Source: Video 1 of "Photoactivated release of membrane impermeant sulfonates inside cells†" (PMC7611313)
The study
The authors attach light-removable protecting groups (TFNB cages) to the two sulfonates of the red fluorescent dye sulforhodamine B. The free dye is charged and cannot cross membranes; the caged diester (BCSR 2, also written BSCR 2) is designed to be able to enter cells. They test what the compound does in cultured cells and how it responds to light.

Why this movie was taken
It follows one cell at high magnification during illumination with 555 nm light, the wavelength used to image rhodamine. The legend gives a HEK 293T cell loaded with 100 nM diester 2, viewed with a 100x objective by wide-field fluorescence. Single greyscale panel; brighter means more fluorescence from the rhodamine dye. No separate organelle marker is shown. The printed clock runs from 0.0 to 298.6 s over 225 frames, about 1.3 s apart. Scale bar 10 µm.

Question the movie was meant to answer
Does the dye's fluorescence in the cell change in intensity or distribution during 555 nm illumination, and if so when and where?

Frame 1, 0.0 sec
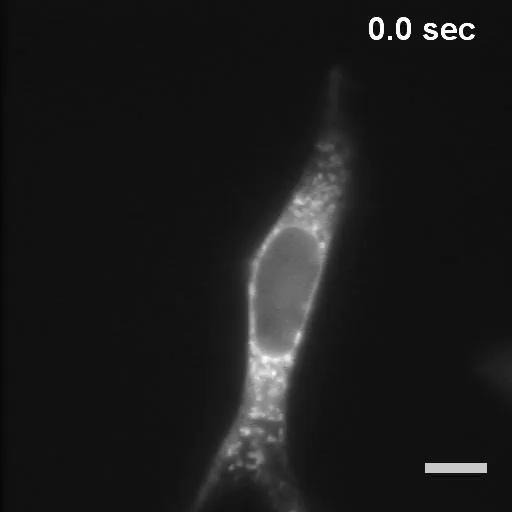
The caged dye has entered this living HEK 293T cell and sits mainly on structures in the cytoplasm. Free sulforhodamine B carries two sulfonates and a net negative charge, so membranes exclude it. Masking both sulfonates should leave the cationic rhodamine core with a net positive charge. In other cells, lipophilic cations of this kind cross the plasma membrane and collect in mitochondria, drawn by the inside-negative potential across the inner membrane that respiration maintains.

The pattern fits that expectation: short rods and granules crowd both ends of the nucleus, line the thin cytoplasm along its sides and extend into the tapering processes. They are probably mitochondria, but with no organelle marker, some could be ER or other membranes. Between them lies a diffuse cytoplasmic signal. The nucleus is dimmer and nearly even, with no nucleoli standing out; wide-field blur from above and below contributes an unknown share of that signal.

The test is whether 555 nm light, which excites the rhodamine, leaves this distribution intact. Light could bleach the dye, remove cages, or damage the dye-loaded organelles and weaken their hold on it. At time zero the organelles still retain the dye, the nucleus is relatively poor in it, and the cell looks intact, elongated and attached.

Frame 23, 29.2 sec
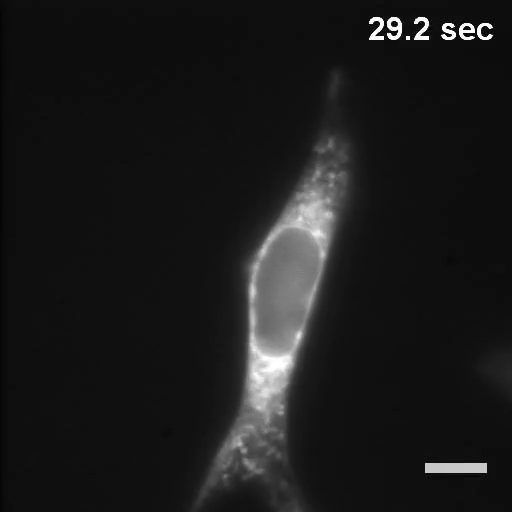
The cell's dye signal rises rather than bleaching during the first half-minute of 555 nm light, and it rises nearly everywhere. The nucleus, the cytoplasmic rim along it and the organelle mass on the unforked side each gain roughly 18%, so the nucleus shares fully in the brightening while keeping a sharp boundary. At both nuclear poles the gaps between organelles gradually fill in, so separate rods merge into a hazier mass. On the side toward the forked process, about a third of that mass already reaches the display ceiling, so its gain is at least as large.

A proportional rise would follow if light removes cages that quench the rhodamine wherever the dye sits. Dye leaving the organelles for nearby cytoplasm, ER or nucleoplasm, where it would be less self-quenched, could add to it. Blur from brighter cytoplasm above and below contributes an unknown part of the nuclear gain.

Farther out, granules and short threads remain distinct but have shifted and rearranged, so organelle movement continues and any dye loss there is incomplete. The cell outline is essentially unchanged, with no sign of gross damage.

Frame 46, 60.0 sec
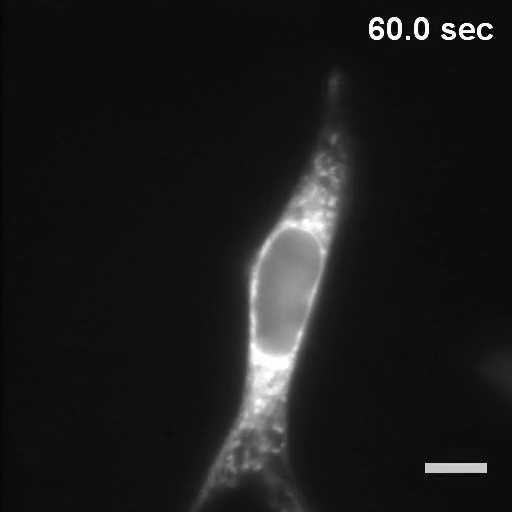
The brightening continues in nucleus and cytoplasm together. Since the start the nucleus has gained about 36%, matching the unforked cytoplasm (about 37%) and only a little behind the rim along its sides (about 43%). The cap against the nuclear pole facing the forked process becomes a solid mass, about half of it now at the display ceiling, and the beaded line along the nuclear sides becomes a more continuous rim. Within the nucleus the middle gains slightly more than the edge, as nuclear thickness or out-of-focus cytoplasm would produce.

The rise therefore gives no sign that the added dye is kept out of the nucleus. In permeabilised cells of other lines, a free sulfonated dye of similar size mostly fills nuclei within about 10 seconds [PMC12867411], so a freed cytosolic pool would keep the nucleus in step. Uncaging inside organelles with blur reaching the nucleus would look much the same.

In the processes, the short threads give way to rounder granules, with small loops toward the unforked tip. Mitochondria under light stress often fragment or curl this way, but ordinary movement or focus shifts could look similar. The cell's outline holds, so no gross membrane failure is evident.

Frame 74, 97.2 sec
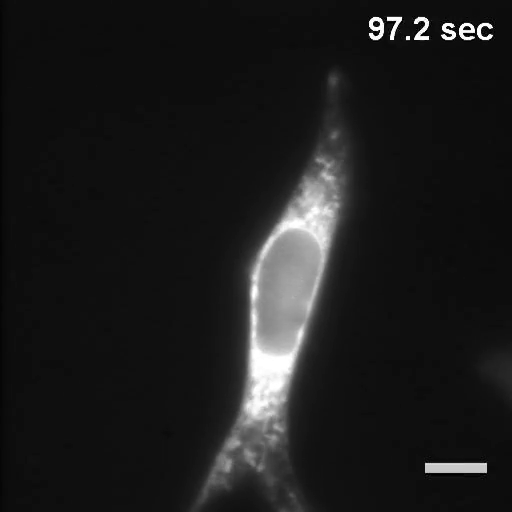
The cell keeps gaining rhodamine fluorescence, with no sudden release, and the nucleus now gains faster than the organelle mass on the unforked side: about 14% since 60 s, against about 7%. It stands about 55% above its starting level, even and sharply bounded. The cap at the nuclear pole facing the forked process is now so bright that most of its detail and its true gain are hidden by saturation, and strong signal spreads outward into the organelle mass beyond it.

Uncaged dye, with its charges restored, could be reaching the cytosol and nucleoplasm in growing amounts. Blur from the saturated perinuclear cytoplasm could also lift the nucleus, and bleaching or movement of organelles could hold back the unforked side. Steady light-driven uncaging or dequenching would fit the slow rise; continued uptake remains possible if caged dye is still in the medium.

In the processes, the granules and small loops have given way to short, curved threads and coarser clumps. This weakens my earlier suggestion of light-induced fragmentation; movement, clustering or focus now explain it at least as well. The organelles still hold enough dye to stand out, and the cell remains attached with its outline unchanged.

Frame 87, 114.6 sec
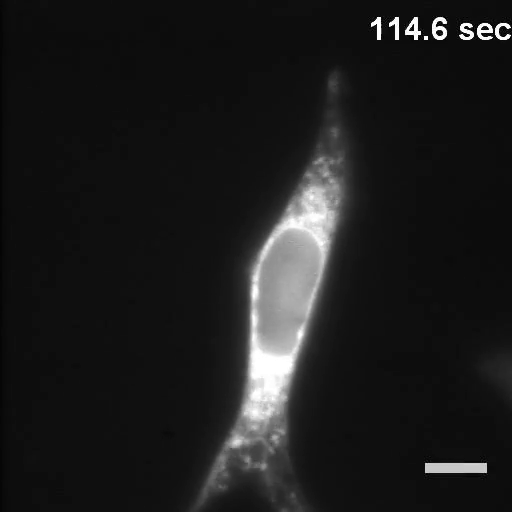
The cell's rhodamine signal keeps climbing at a slightly slower pace over these 17 seconds, while the dye-holding organelles keep rearranging. The nucleus gains about 4 to 5% and the organelle mass on the unforked side a similar amount, so the rise has not reached a plateau. The nuclear boundary stays sharp and there is no burst. The cap at the nuclear pole facing the fork remains saturated, so a rise there could go unseen.

Just beyond that cap, separate rods blur further into a bright haze, as they do more mildly at the opposite pole. Dye spreading into surrounding membranes would do this, as would organelles crowding or leaving focus.

At the base of the fork, the coarse clumps gradually give way to granules, small loops and thin threads that partly link up. If these are mitochondria, the recurring loops keep light stress possible, as curled and ring forms occur in stressed mitochondria elsewhere, but ordinary movement still fits. They retain enough dye to stand out, so any loss is partial, and the cell's outline holds.

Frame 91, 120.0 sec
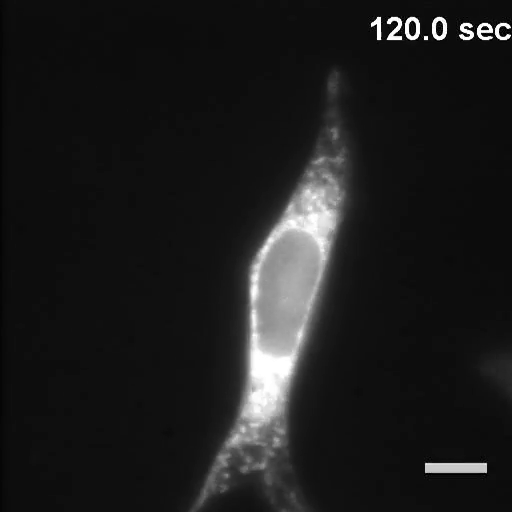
The cell holds its dye distribution essentially steady over these five seconds, with no burst of release. The nucleus ends within 1% of its starting brightness behind a sharp boundary, too short a step to show its slow climb, and the cap at the fork-side nuclear pole remains saturated.

The organelles are what appear to change, modestly. At the fork base, the linked threads and open loop become harder to trace, and the dye now marks more separate granules. Toward the unforked tip, granules and short threads stand out a little more clearly. If these are mitochondria, the beading could be early fragmentation, but five seconds is short for widespread division. Both processes blur together at about 117 to 119 s and sharpen together at 120 s, so a small focus change is the likelier cause.

The return of distinct granules shows that organelles in the processes still hold dye well above their surroundings. The cell's outline is intact, and nothing here separates uncaging from dequenching.

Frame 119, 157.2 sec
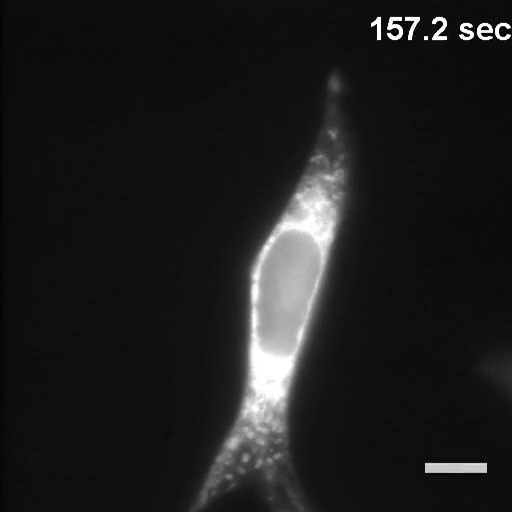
The cell gains more rhodamine signal over these 37 seconds, gradually and without a burst. The nucleus and the pole facing the unforked tip rise together, by about 8 to 9%; there the cytoplasm fills in and starts to resemble the saturated cap at the opposite pole. The nucleus brightens evenly and keeps its sharp boundary. It again gains more than the granular mass farther along the unforked side (about 5%), as dye entering the nucleoplasm would cause, though blur from the brighter perinuclear cytoplasm could account for some or all of it.

Beyond the fork-side cap, the bright mass breaks into separate granules with dimmer gaps, and its solid part now ends slightly nearer the nucleus. At the fork base the dye marks short, mostly isolated ovals rather than linked threads. If these are mitochondria, their persistence as ovals makes fragmentation or rounding more plausible than I allowed at 120 s, though focus and movement still contribute. They still stand out from their surroundings, so they have not emptied, and the cell's outline holds.

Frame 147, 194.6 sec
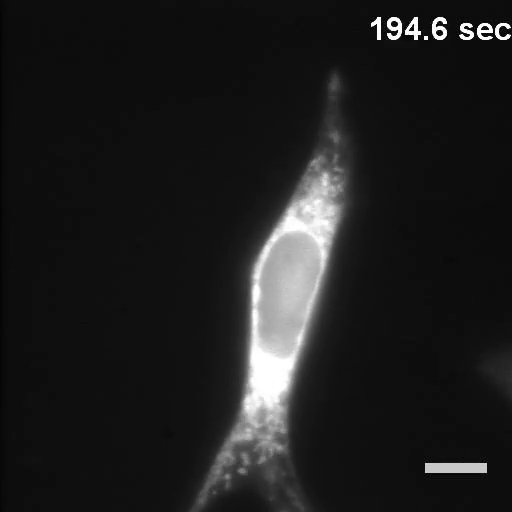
The cell keeps accumulating rhodamine signal in and beside the nucleus, slowly and without a release event. The nucleus gains about 7% behind a sharp boundary, while the granular mass farther along the unforked side no longer rises; nuclear signal is thus growing relative to those unsaturated organelles. The saturated cap at the fork-side pole fills in and extends about 1 µm farther toward the fork, and a smaller bright cap covers the opposite pole. Freed dye passing from organelles into cytosol and nucleoplasm would shift the balance this way, as would bleaching in the organelles or blur from the growing caps. After more than three minutes of 555 nm light, any net bleaching of the whole cell is outweighed by brightening, though saturation hides how fast the caps are rising.

At the fork base, the isolated ovals give way to short curved pieces and clumps, some closer to the nuclear side, leaving the fork's crotch dimmer. Their persistence as ovals was therefore overstated at 157 s, and lasting fragmentation is less secure. Organelles moving toward the nucleus could supply part of the cap's growth, alongside uncaging or dequenching. They still retain dye, and the cell's outline holds.

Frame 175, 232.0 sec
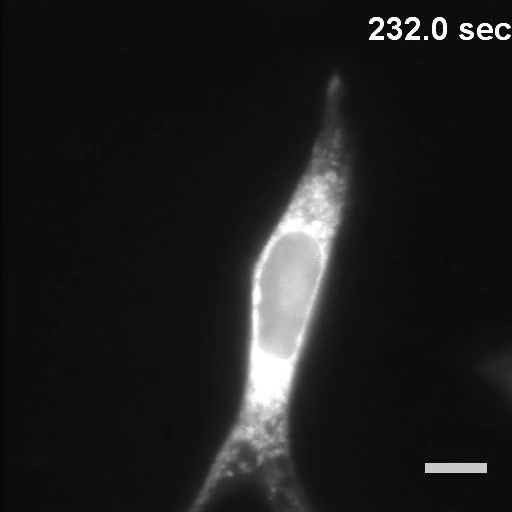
The cell's outer dye-bearing organelles lose contrast while the nucleus keeps gaining, by about 5% behind its sharp boundary. On the unforked side, granules that stood out well into the process become faint. Total signal along that process barely falls even near the tip, and it rises slightly where the granules had been, so the dye has not been drawn back toward the nucleus. Dye spreading from organelles into nearby ER or cytoplasm would flatten the granules this way; focus drift would look the same.

At the fork base, separate ovals give way to a hazy, mottled network around dark, rounded gaps, clearest from about 213 s. Signal just nuclear-ward of these gaps increases, so some organelles probably move or crowd there. The gaps may be dye-free vacuoles or simply spaces vacated by organelles.

The fork-side cap stays saturated, hiding any further gain. The granular mass on the unforked side does not brighten with the nucleus, so nuclear signal again grows relative to it. Any leak is gradual rather than a flood, and the cell's outline remains intact.

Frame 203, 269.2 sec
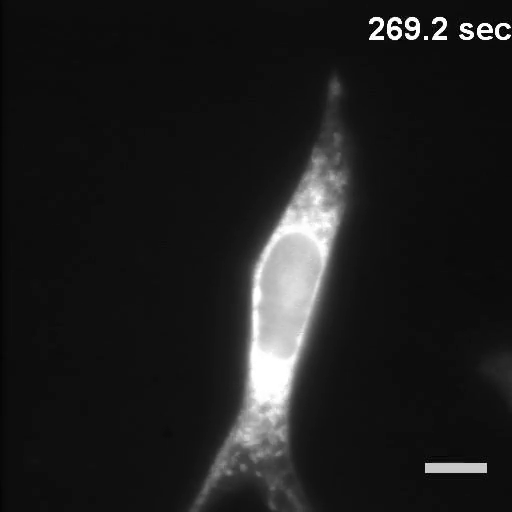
The cell redistributes its dye-bearing organelles without any burst of release, and the nucleus brightens about 4% behind its sharp boundary, its pace still slowing. On the unforked side, the bright mass gradually loosens into clumps with dimmer gaps, and some granules stand out a little again farther into the process. The loss of contrast there was therefore partly reversible, which favours organelle movement or focus drift over complete emptying of the organelles.

At the fork base, the dark rounded gaps change shape and partly fill, while granules and thin curved threads become distinct in the branches. This favours spaces between moving organelles over stable vacuoles.

Around the unforked nuclear pole, lumpy signal gives way to a smoother, continuous bright arc, clearest from about 250 s. Dye in the nuclear envelope and adjoining ER would produce this, as would tightly packed mitochondria. The fork-side cap remains saturated, so further uncaging or dequenching there would be hidden. The cell's outline holds.

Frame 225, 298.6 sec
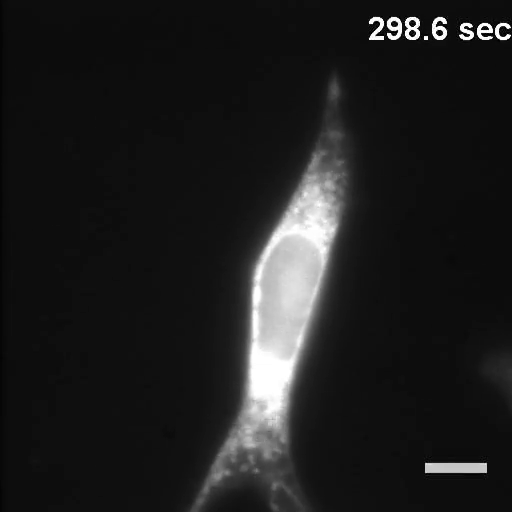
The cell ends five minutes of 555 nm light with a nucleus about twice as bright as at the start, surrounded by still brighter perinuclear cytoplasm, and with no burst of release. Over these last 30 seconds the nucleus gains only about 3%, and its boundary stays sharp. It is now about as bright as the granular mass on the unforked side, which began clearly brighter than the nucleus.

On the unforked side, coarse clumps gradually give way to finer, closely packed granules, distinct by the end. The smooth arc at that pole merges into this mass on one flank, so organelles crowding against the nucleus now explain it at least as well as nuclear envelope. At the fork base, granules shift and a thin loop persists in one branch; if these are mitochondria, the finer grain could be fragmentation, but movement or focus would also do it.

Across the movie, brightening outweighs bleaching. Light-driven uncaging could explain this: restored negative charges would keep freed dye inside the cell, partly in the organelles that released it and partly, the nuclear gain suggests, in cytosol and nucleoplasm. Dequenching, blur or continued uptake remain possible contributors, and saturation of the fork-side cap hides late gains.

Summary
Masking both sulfonates should let the rhodamine cross membranes and, as a lipophilic cation, collect in mitochondria; rhodamine B esters do so in other cells [PMC7409196]. Photolysis would restore its negative charges and keep it inside the cell. At 0 s the HEK 293T cell holds dye in rods and granules, probably mitochondria, above a diffuse cytoplasmic signal and a dimmer nucleus. Under 555 nm light, nucleus and unsaturated cytoplasm first brighten in step, by about 18% at 29 s and 36% at 60 s. After that the nucleus keeps rising, to about twice its starting level at 298.6 s, while the granular mass on the unforked side levels off near 1.6 times from about 157 s. The fork-side nuclear pole begins to saturate by 29 s and is mostly saturated by 97 s; the opposite pole fills in between 120 and 195 s. Rods beside the nucleus merge into a haze, while organelles in the processes stay visible and keep rearranging. The cell stays attached and intact in outline.

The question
Yes: fluorescence rises throughout illumination, gradually and without a burst. The nuclear rise slows about threefold from start to end but has not reached a plateau. The distribution also changes: discrete organelles near the nucleus at 0 s give way to a smooth, bright mass, and from about 97 s the nucleus gains on the unsaturated organelles, while granules persist farther out. Saturation of the fork-side cap hides its late kinetics.

The authors attribute the rise to uncaging. This movie has no dark control or cage-specific readout, but a companion movie supports light dependence: an already illuminated field is about twice as bright as neighbouring fields not previously imaged. Continued uptake alone is therefore unlikely. Uncaging and light-driven dequenching are not separated, and without organelle markers neither the starting compartment nor the route into cytosol and nucleus is shown.

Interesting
1. The nucleus doubles in brightness, and the ratio of unforked organelle mass to nucleus falls from about 1.2 to 0.9. In a companion field, several nuclei keep brightening after about 97 s while neighbouring cytoplasm levels off and dims slightly, which blur from that cytoplasm would not explain. Freed dye probably enters the nucleoplasm; bleaching in the organelles could contribute to the falling ratio. Confidence: high for the rise, moderate for nuclear entry. Test: confocal sectioning, nuclear FRAP and a dark control.

2. The fork-side cap brightens earlier and more smoothly than the opposite pole. Juxtanuclear ER or Golgi may collect dye there, or the cytoplasm may simply be thicker. Confidence: high for the asymmetry, low for its identity. Test: unsaturated imaging with mitochondrial, ER and Golgi markers and a volume dye.

3. The nucleus shifts about 1 µm toward the fork, mostly between 97 and 175 s, more than the roughly 0.2 µm drift of a neighbouring cell. Its fork-side end goes from rounded to oblique, evident by about 157 s, while a bright clump on one flank, visible from about 95 s, grows until about 210 s and indents the outline. Crowding organelles or cytoskeletal tension could deform it; a focus change could mimic part of this. Confidence: moderate for the shape change, low for the mechanism. Test: z-stacks with a nuclear-envelope marker, unloaded illuminated cells and cytoskeletal inhibitors.

